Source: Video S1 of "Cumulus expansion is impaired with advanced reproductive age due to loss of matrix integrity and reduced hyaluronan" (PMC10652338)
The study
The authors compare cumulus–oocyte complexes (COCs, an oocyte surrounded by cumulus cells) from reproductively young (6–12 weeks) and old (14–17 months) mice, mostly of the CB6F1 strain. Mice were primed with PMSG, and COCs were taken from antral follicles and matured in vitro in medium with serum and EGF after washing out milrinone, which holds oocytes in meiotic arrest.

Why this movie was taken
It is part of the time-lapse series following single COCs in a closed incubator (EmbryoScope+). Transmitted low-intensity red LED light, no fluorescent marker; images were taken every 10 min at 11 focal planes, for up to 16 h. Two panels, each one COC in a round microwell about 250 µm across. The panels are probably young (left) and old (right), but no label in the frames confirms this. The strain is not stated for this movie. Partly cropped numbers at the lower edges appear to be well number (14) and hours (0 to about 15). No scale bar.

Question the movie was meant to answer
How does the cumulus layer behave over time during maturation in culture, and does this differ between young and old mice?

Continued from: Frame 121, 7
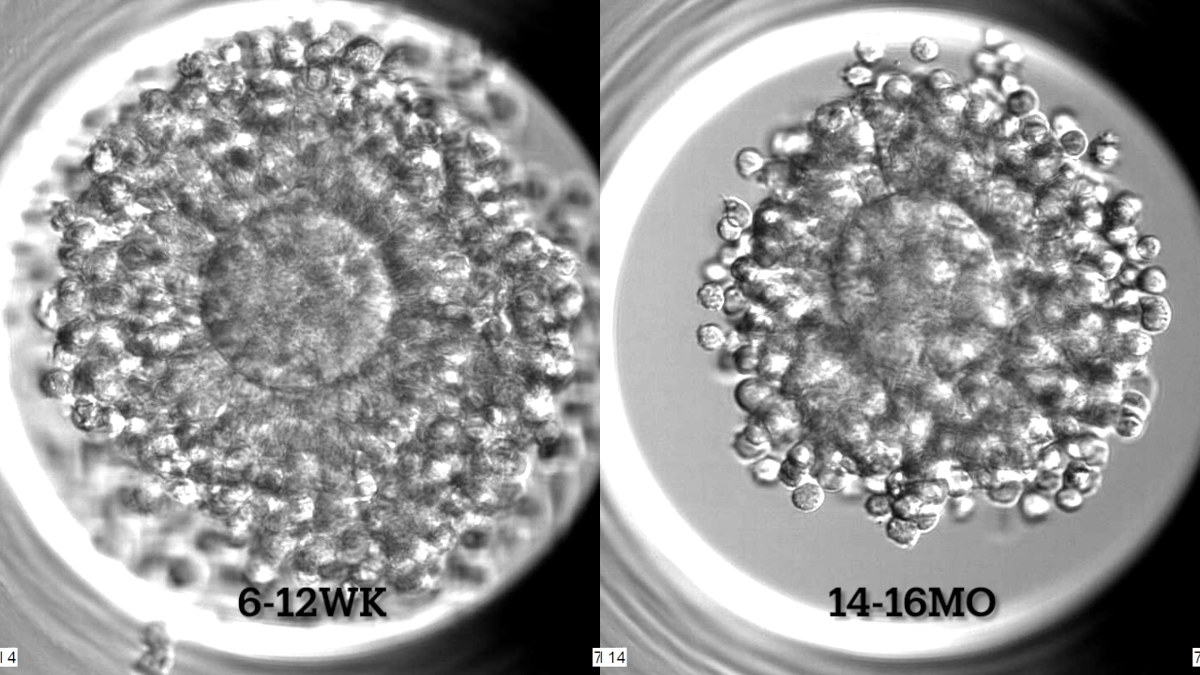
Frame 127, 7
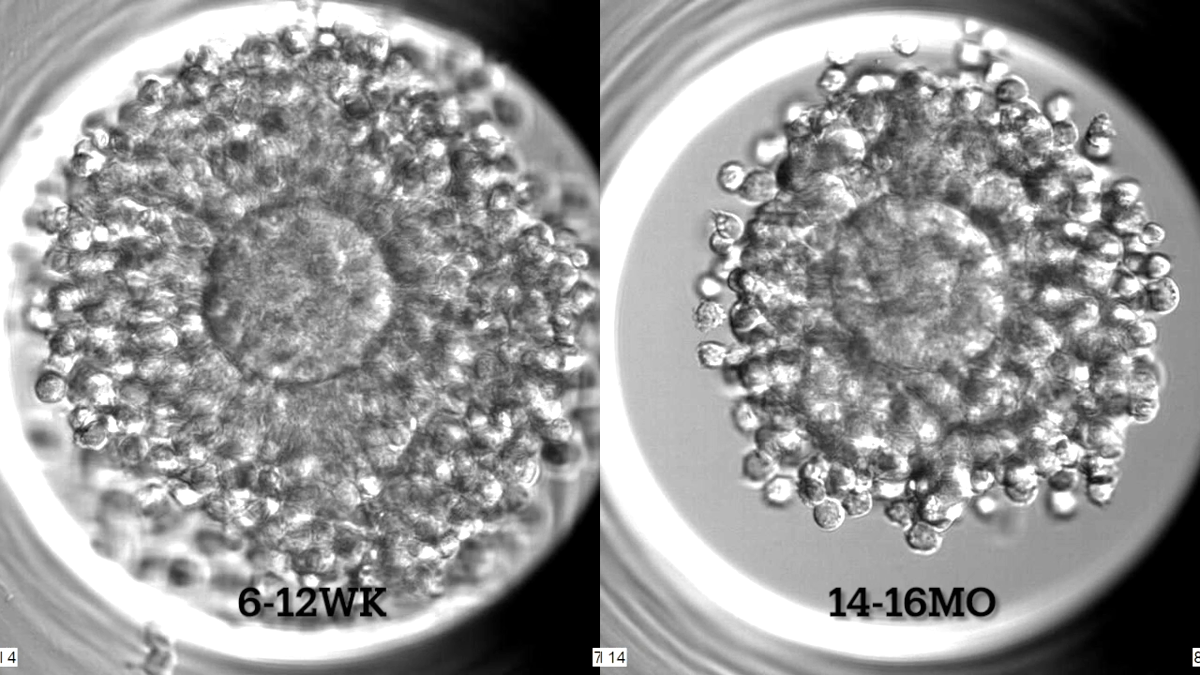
The old complex now turns as one body while its coat swells slightly. Loose rim cells on opposite sides shift in the same rotational direction and keep their order and spacing, each ending only a little farther from the oocyte. Even nearly detached cells follow the turn, which strengthens the case for a shared elastic matrix, probably hyaluronan, although fine cell processes could also couple them. The cleft I described next to the zona is no longer recognisable as the view changes, so it may have been a view-dependent gap, not a persistent opening. A few rim cells remain rough or irregular; whether they are blebbing or dying is unclear.

The young coat also moves outward slightly on several sides while its oocyte keeps its size. Its outer layer stays continuous, and radial cell files still meet the zona, so the corona is probably still anchored. The old oocyte's outline becomes clearer, probably because of rolling or focus. Neither oocyte shows a clear polar body, and their meiotic stages remain unreadable.

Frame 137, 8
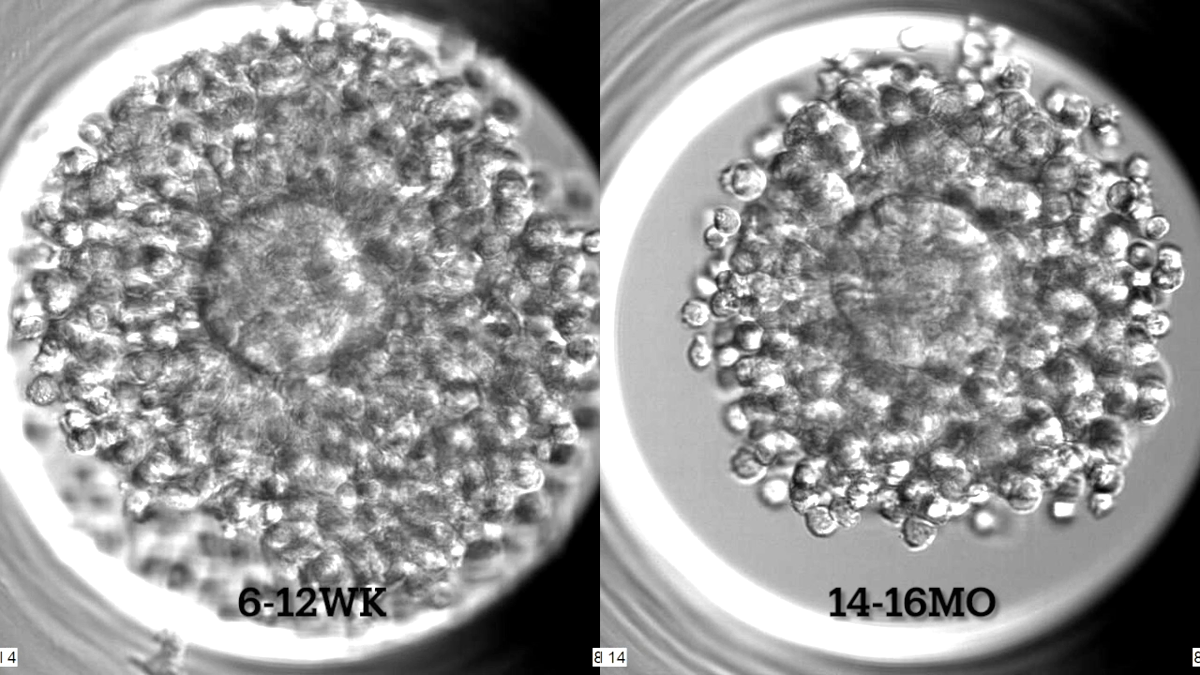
Hyaluronan swelling probably continues in both coats and now loosens the young coat's deeper cells. The young outer cells move toward the well wall, especially on the flank that already had more free cells. Between that rim and the zona, the tight radial files give way to rounder, separately visible cells. Fine streaks remain at the zona, so the corona probably still holds on there. In the young oocyte, a bright crescent appears along one flank and shifts inward while the opposite edge stays put. The oocyte may be drawing back from the zona there, or cumulus cells may be sliding over that flank; a slight tilt could look alike. In the same kind of incubator, oocytes extrude the first polar body at about 8.5 h on average (PMC10239409), so a change in the oocyte is plausible, but no polar body is distinguishable.

The old coat spreads at the same pace, its cells moving apart by nearly 1% every ten minutes, as the young cells do. Its rim cells keep their order, as expected if a soft matrix holds them. More rim cells look rough or clustered, including along the lower border; blebbing, early death or focus could explain this. So far this pair gives no sign of weaker expansion in the old complex.

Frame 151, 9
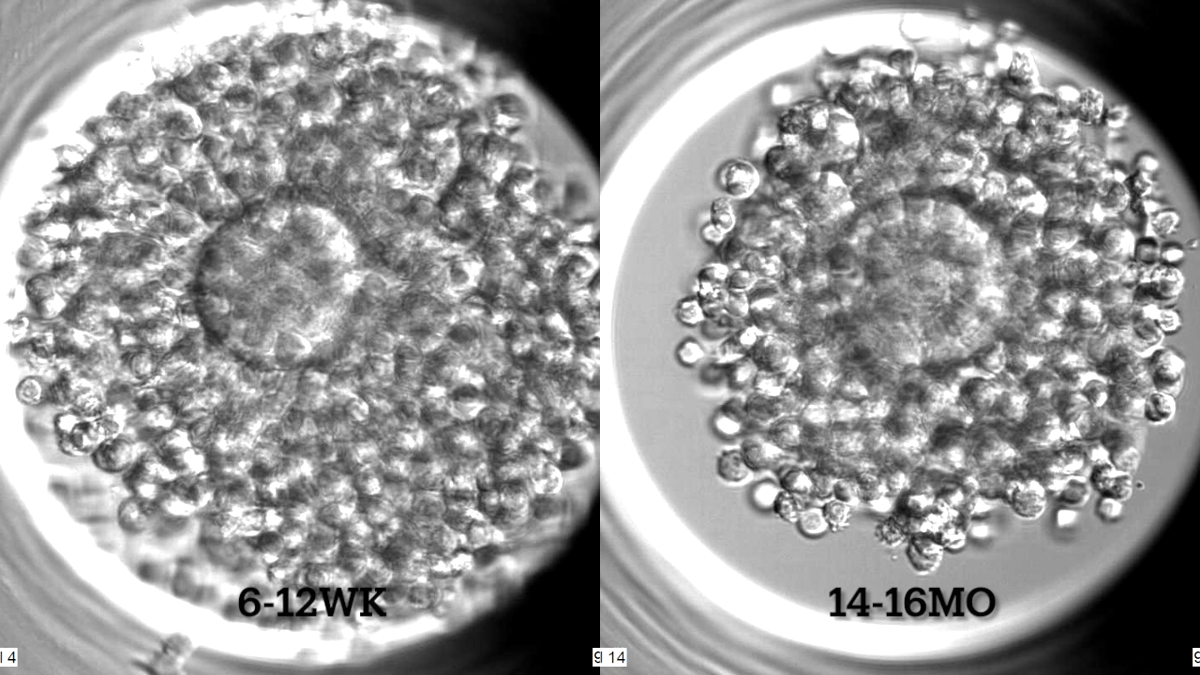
Cumulus loosening now reaches close to the young oocyte. Between rim and zona, most of the fine radial streaks give way to separate rounded cells, especially below the oocyte, while the rim advances little, partly because it has met the well wall. A few streaks still meet the zona, so some corona contact may persist. The young oocyte's clear disc ends this interval about one-sixth narrower than it was at 7 h: its edge on one flank has moved inward, and rounded cells occupy the place of its former border. Retraction from the zona, cumulus settling over that side or a higher optical section could each do this, so it does not show that the oocyte has shrunk or divided.

The old coat also gains distinct cells below its oocyte and extends slightly at its lower border. A segmented band with short radial lines becomes clearer around that oocyte. Corona cell ends or processes crossing the zona would look like this, suggesting that the corona remains attached, but the pattern cannot show whether gap junctions work. Rough cells gather into a protruding clump at the lower rim and stay rough. Sustained blebbing, which also accompanies cumulus cell movement, or early death is likelier than focus alone. Neither oocyte shows a clear polar body.

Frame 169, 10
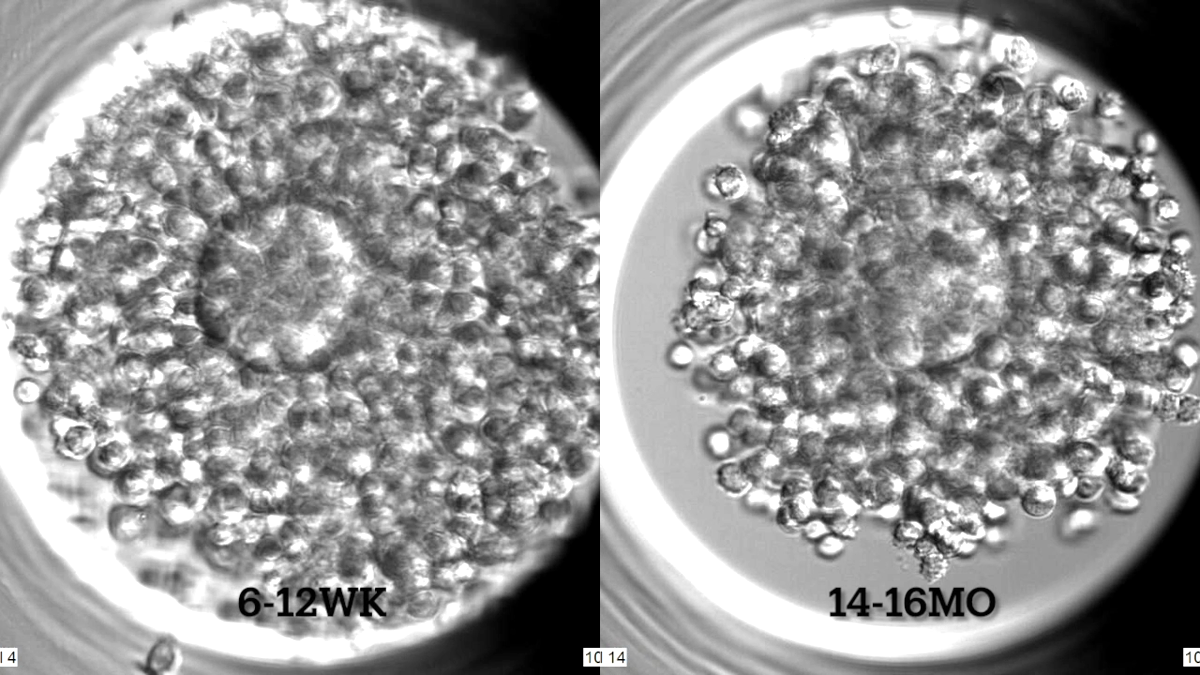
Matrix swelling is slowing in both coats, to about half its earlier pace, while more of the old complex's rim cells change surface texture. A slowdown after about 8 h is usual in mouse COCs of both ages (PMC10239409). The old outline widens a little, mainly on the flank nearest the well wall. Several rim cells that had been smooth spheres turn coarse and knobbly on both flanks and at the top, and the lower clump stays rough with small particles beside it. Spread to new cells over about an hour makes sustained blebbing likelier than focus alone. Blebs can mean early apoptosis, but cumulus cells also bleb as they become motile (PMC13419792), and nothing here marks death. These cells stay in place, so the matrix probably still holds them.

The segmented band around the old oocyte becomes obscured as overlying cells and a changed view blur its edge, so its loss does not show corona detachment.

The young coat nearly fills the well and gains little width, and its cells now hold their pattern closely from image to image. Rounded cells lie close to its zona, with few radial streaks left, consistent with deeper loosening, though its oocyte also blurs. No polar body is distinguishable in either.

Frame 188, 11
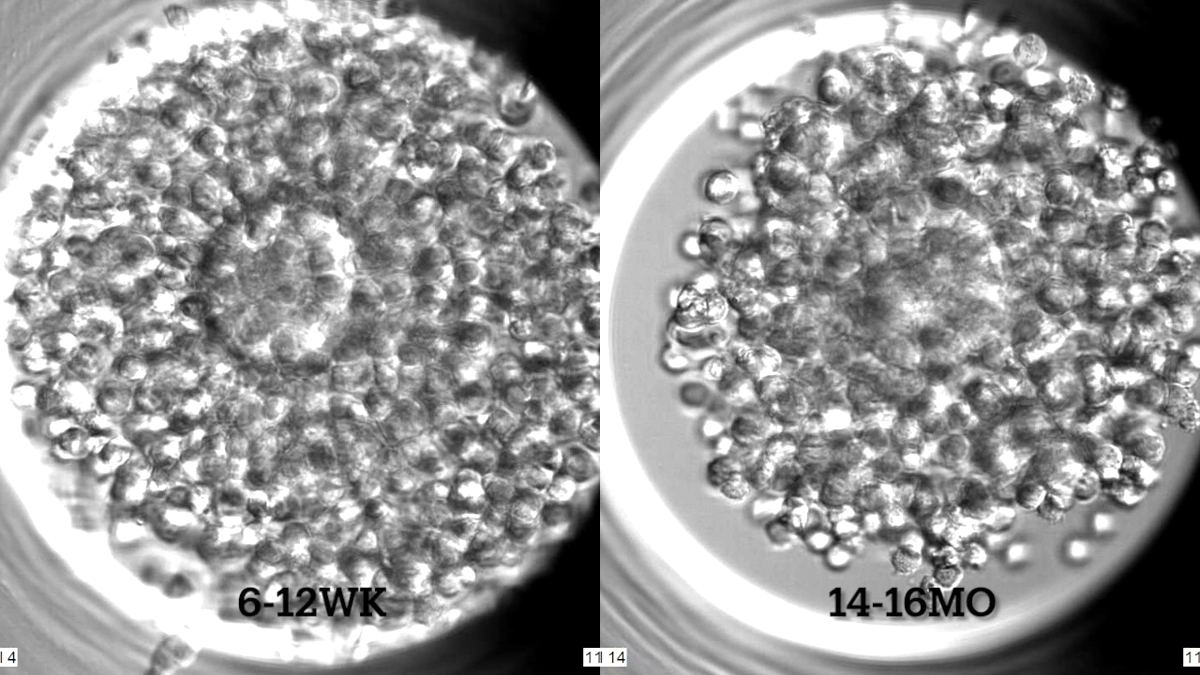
The outward swelling has nearly stalled in both complexes, while cells keep rearranging within each coat. In the old complex, the protruding lower clump loosens into separate, mostly rounder cells that stay near the rim, so adhesion between them probably weakens while matrix still holds them. At least one rough cell on the free flank becomes smoother, yet a clump there and several cells on the opposite flank stay coarse. This mixture weakens my reading of spreading early apoptosis: reversible blebbing or focus probably explains some cells, and a few may still be dying. Rounded cells also become more distinct above the oocyte, suggesting deeper loosening, but its edge sharpens and fades as the view changes.

The young coat keeps its width, probably limited partly by the well wall. Rounded cells now ring and overlap its oocyte's margin, so cumulus remains close to the zona even though the radial files have opened. The oocyte's slightly smaller clear disc probably reflects that overlap or focus, not shrinkage. No polar body is distinguishable in either.

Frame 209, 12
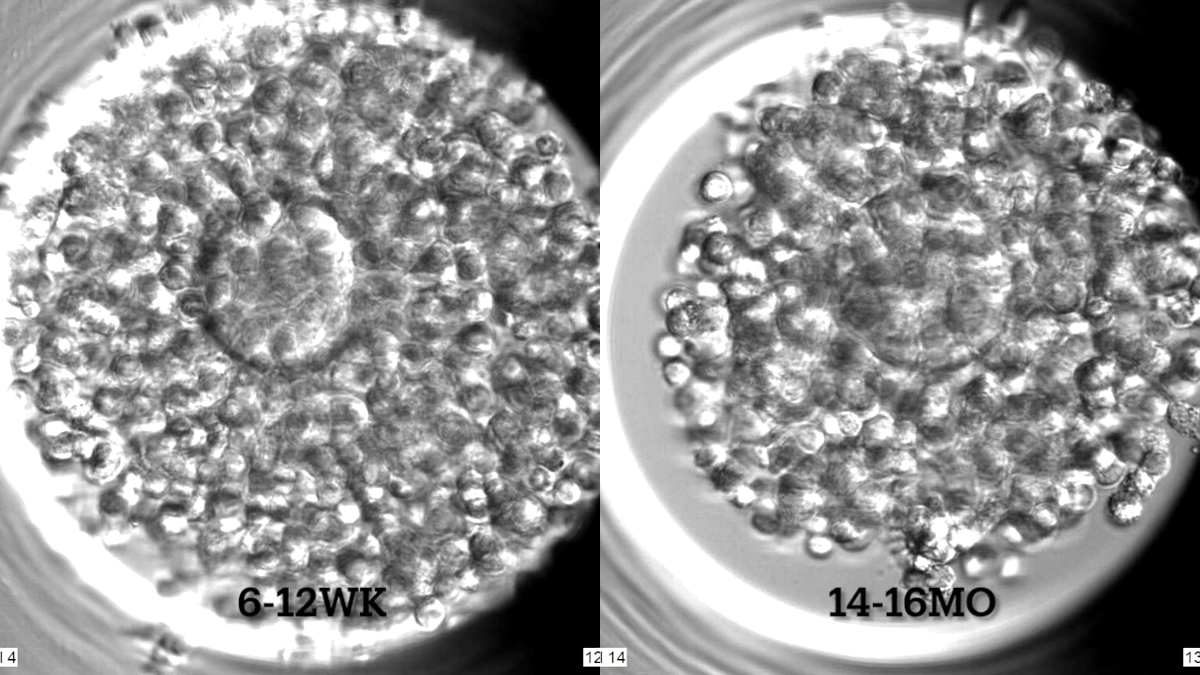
Net expansion has probably reached a plateau in both complexes: neither rim gains lasting width, although cells keep shifting within the coats. In other mouse COCs, hyaluronan synthesis declines later in maturation, which would fit, but the young coat is also confined by its well. The old coat stops with free space still beside one flank, so the wall cannot explain its limit there; fewer cells or less matrix could.

The old complex's lower clump draws into a compact, coarse mass again, so the loosening I described was temporary or partly a changed view. A second coarse cluster protrudes on the lower flank nearest the wall. Persistent roughness favours sustained blebbing or some cell death, perhaps with cells sticking together, yet smooth cells remain beside them.

Rounded cumulus cells still overlie both oocytes and abut the zona, so expansion has not stripped either one. Both oocyte outlines sharpen in places, probably through view or focus, but no polar body is distinguishable.

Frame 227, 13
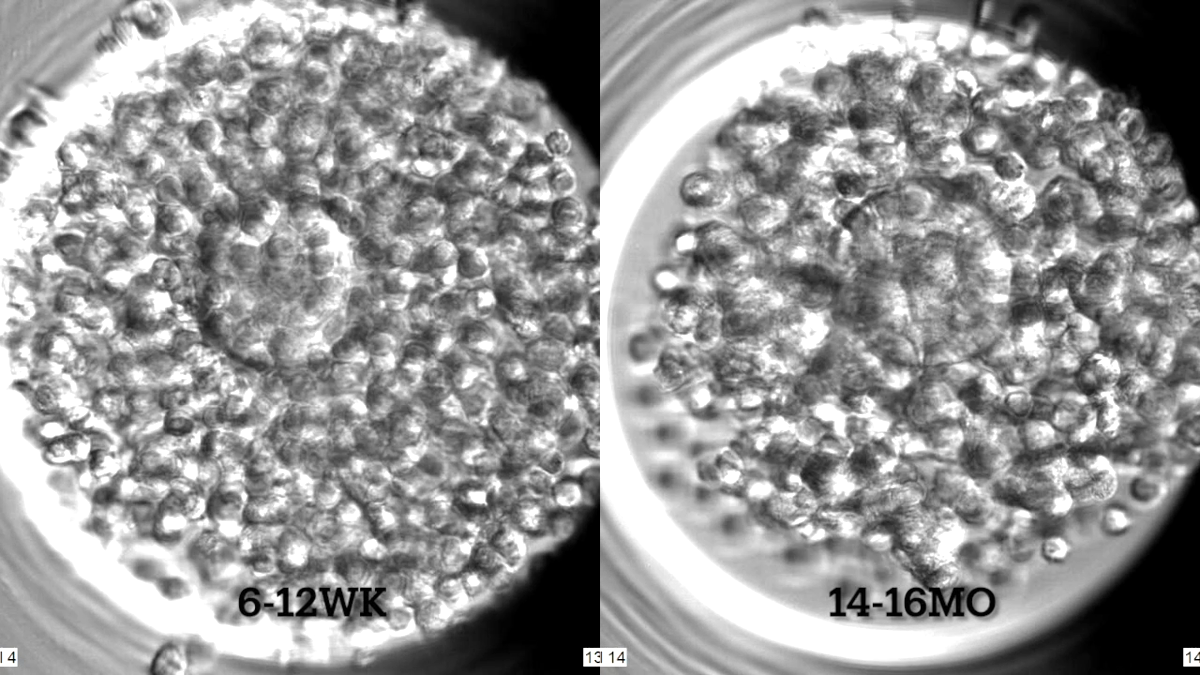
Cumulus cells of the old complex now appear to leave its coat. Blurred round cells, at another depth from the rim, appear beside the free flank within ten to twenty minutes and then extend along the lower border by the end of the interval, over what had been bare well floor. The complex neither shifts nor turns as a body, so this is not a change of pose; cells are probably coming free and settling or crawling on the floor below. Meanwhile the coat loses cohesion gradually: rim cells lose their former order, and a bright gap opens below the oocyte as the cells there crowd together. Weakening of the matrix or of the cells' hold on it would do this. In another mouse study, blocking proprotein convertases left early expansion normal, but from about 12 h cells detached from the matrix and moved to the well edge (PMC13419792). Ordinary settling of the gel remains possible. The lower coarse mass stays rough while some other cells look smoother, so the cells' health remains uncertain.

The young coat stays pressed against its well with little net change. A few rounded cells become distinct at or beyond the wall, probably crawling or pushed over it. Cumulus still surrounds both oocytes, and I see no clear polar body.

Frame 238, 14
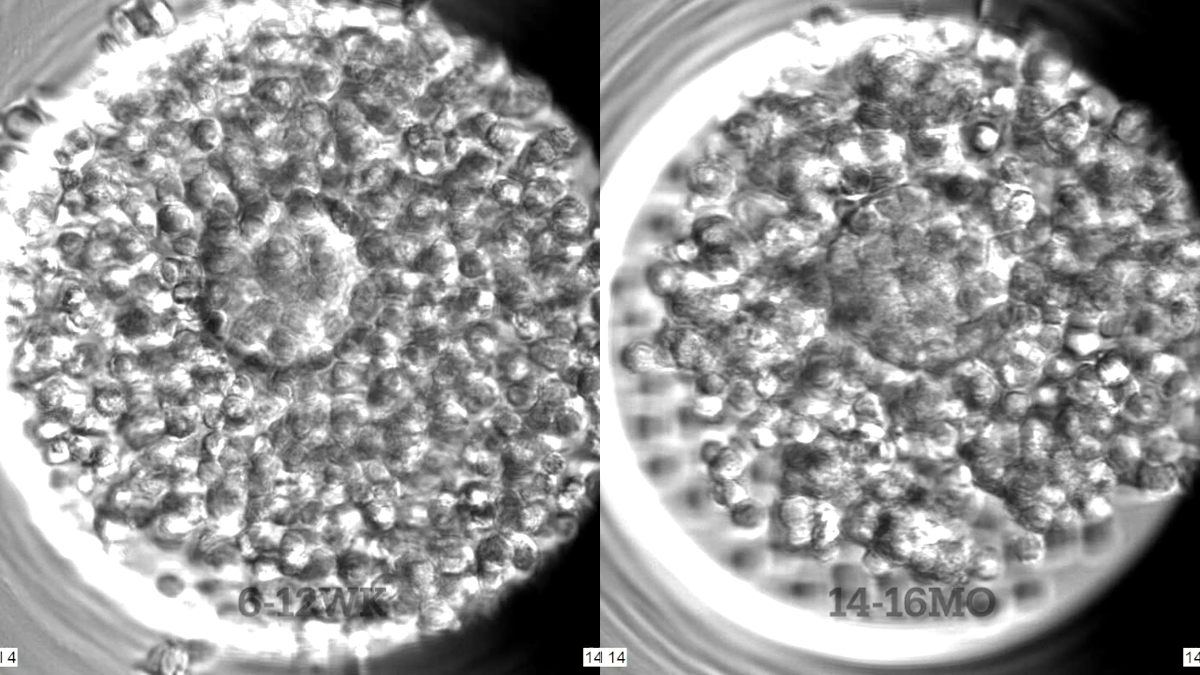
More of the old complex's cumulus cells leave the coat and spread across the floor. Blurred round cells multiply over several steps along the free flank and around the lower border, reaching close to the wall. They are rounded and fairly evenly spaced, whereas the young floor outgrowth began as elongated streaks. Such cells may have dropped from a loosening gel and attached, or crawled out beneath it. The plateau I described applied to the in-focus rim; this late spread is a loss of cells from the coat more than renewed matrix swelling.

Below the old oocyte, the in-focus cells part into clumps with gaps between them, while the lower coarse masses stay aggregated. Cells keep exchanging neighbours, and the coat's pattern matches less and less from one image to the next. Matrix is therefore probably weak or uneven, with adhesion holding some cells in lumps; cell death remains unproven.

The young coat stays continuous and fills its well, and its pattern hardly changes between images, so its cells are probably still gripped by a cohesive matrix as well as confined by the wall. Cumulus still overlies both oocytes, and no polar body is distinguishable.

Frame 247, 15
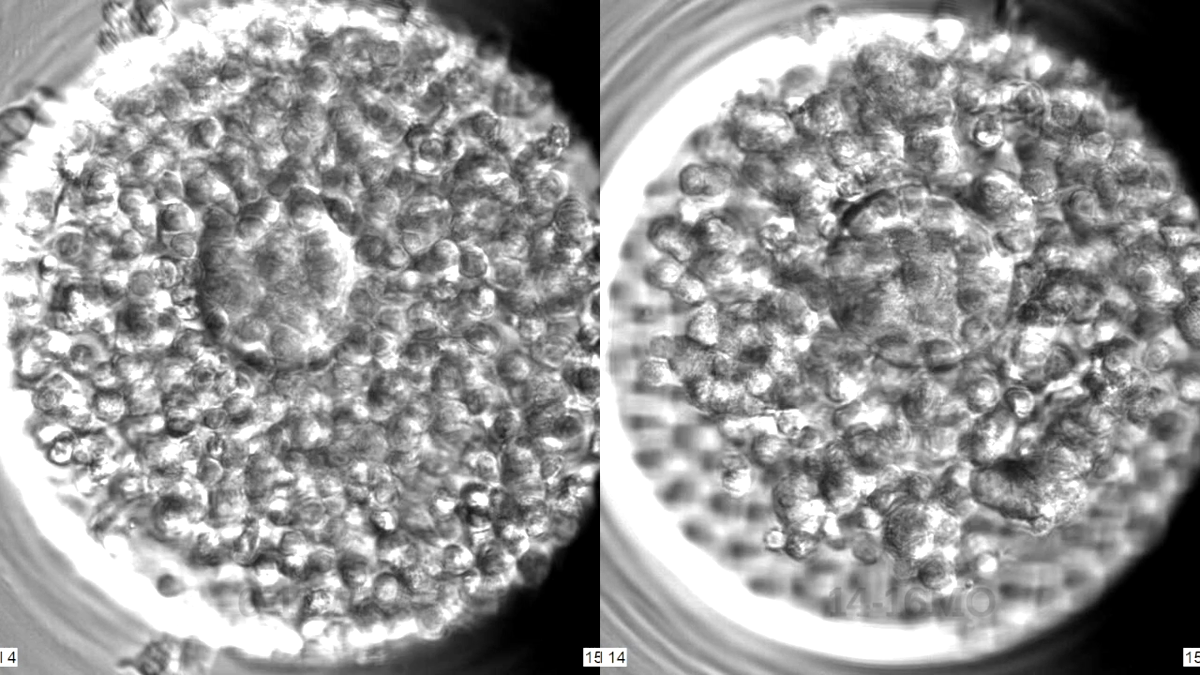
The old complex's cumulus coat keeps coming apart, with its cells redistributed to the floor and into lumps more than swollen outward. Blurred round cells extend along the free flank and now round much of the lower border, close to the wall, about one cell diameter apart, as cells packing side by side on the floor would be. The in-focus coat above them draws back into lumps with gaps between. Late in the interval a large, smooth-edged aggregate appears beside the lower flank, probably cells that stayed stuck together as their surroundings loosened. The lower coarse masses break into smaller clusters with a few loose cells. This patchiness suggests that matrix is being lost or was uneven while cell-to-cell adhesion persists; cell death remains possible but unproven.

Rounded or flattened cells clearly border the old zona as its outline sharpens, so some cumulus still sits against the oocyte.

The young coat barely changes: its cells stay fairly evenly spaced and continuous out to the wall, as expected of a cohesive matrix, though confinement also supports them. This one pair cannot assign the contrast to age, and neither oocyte shows a clear polar body.

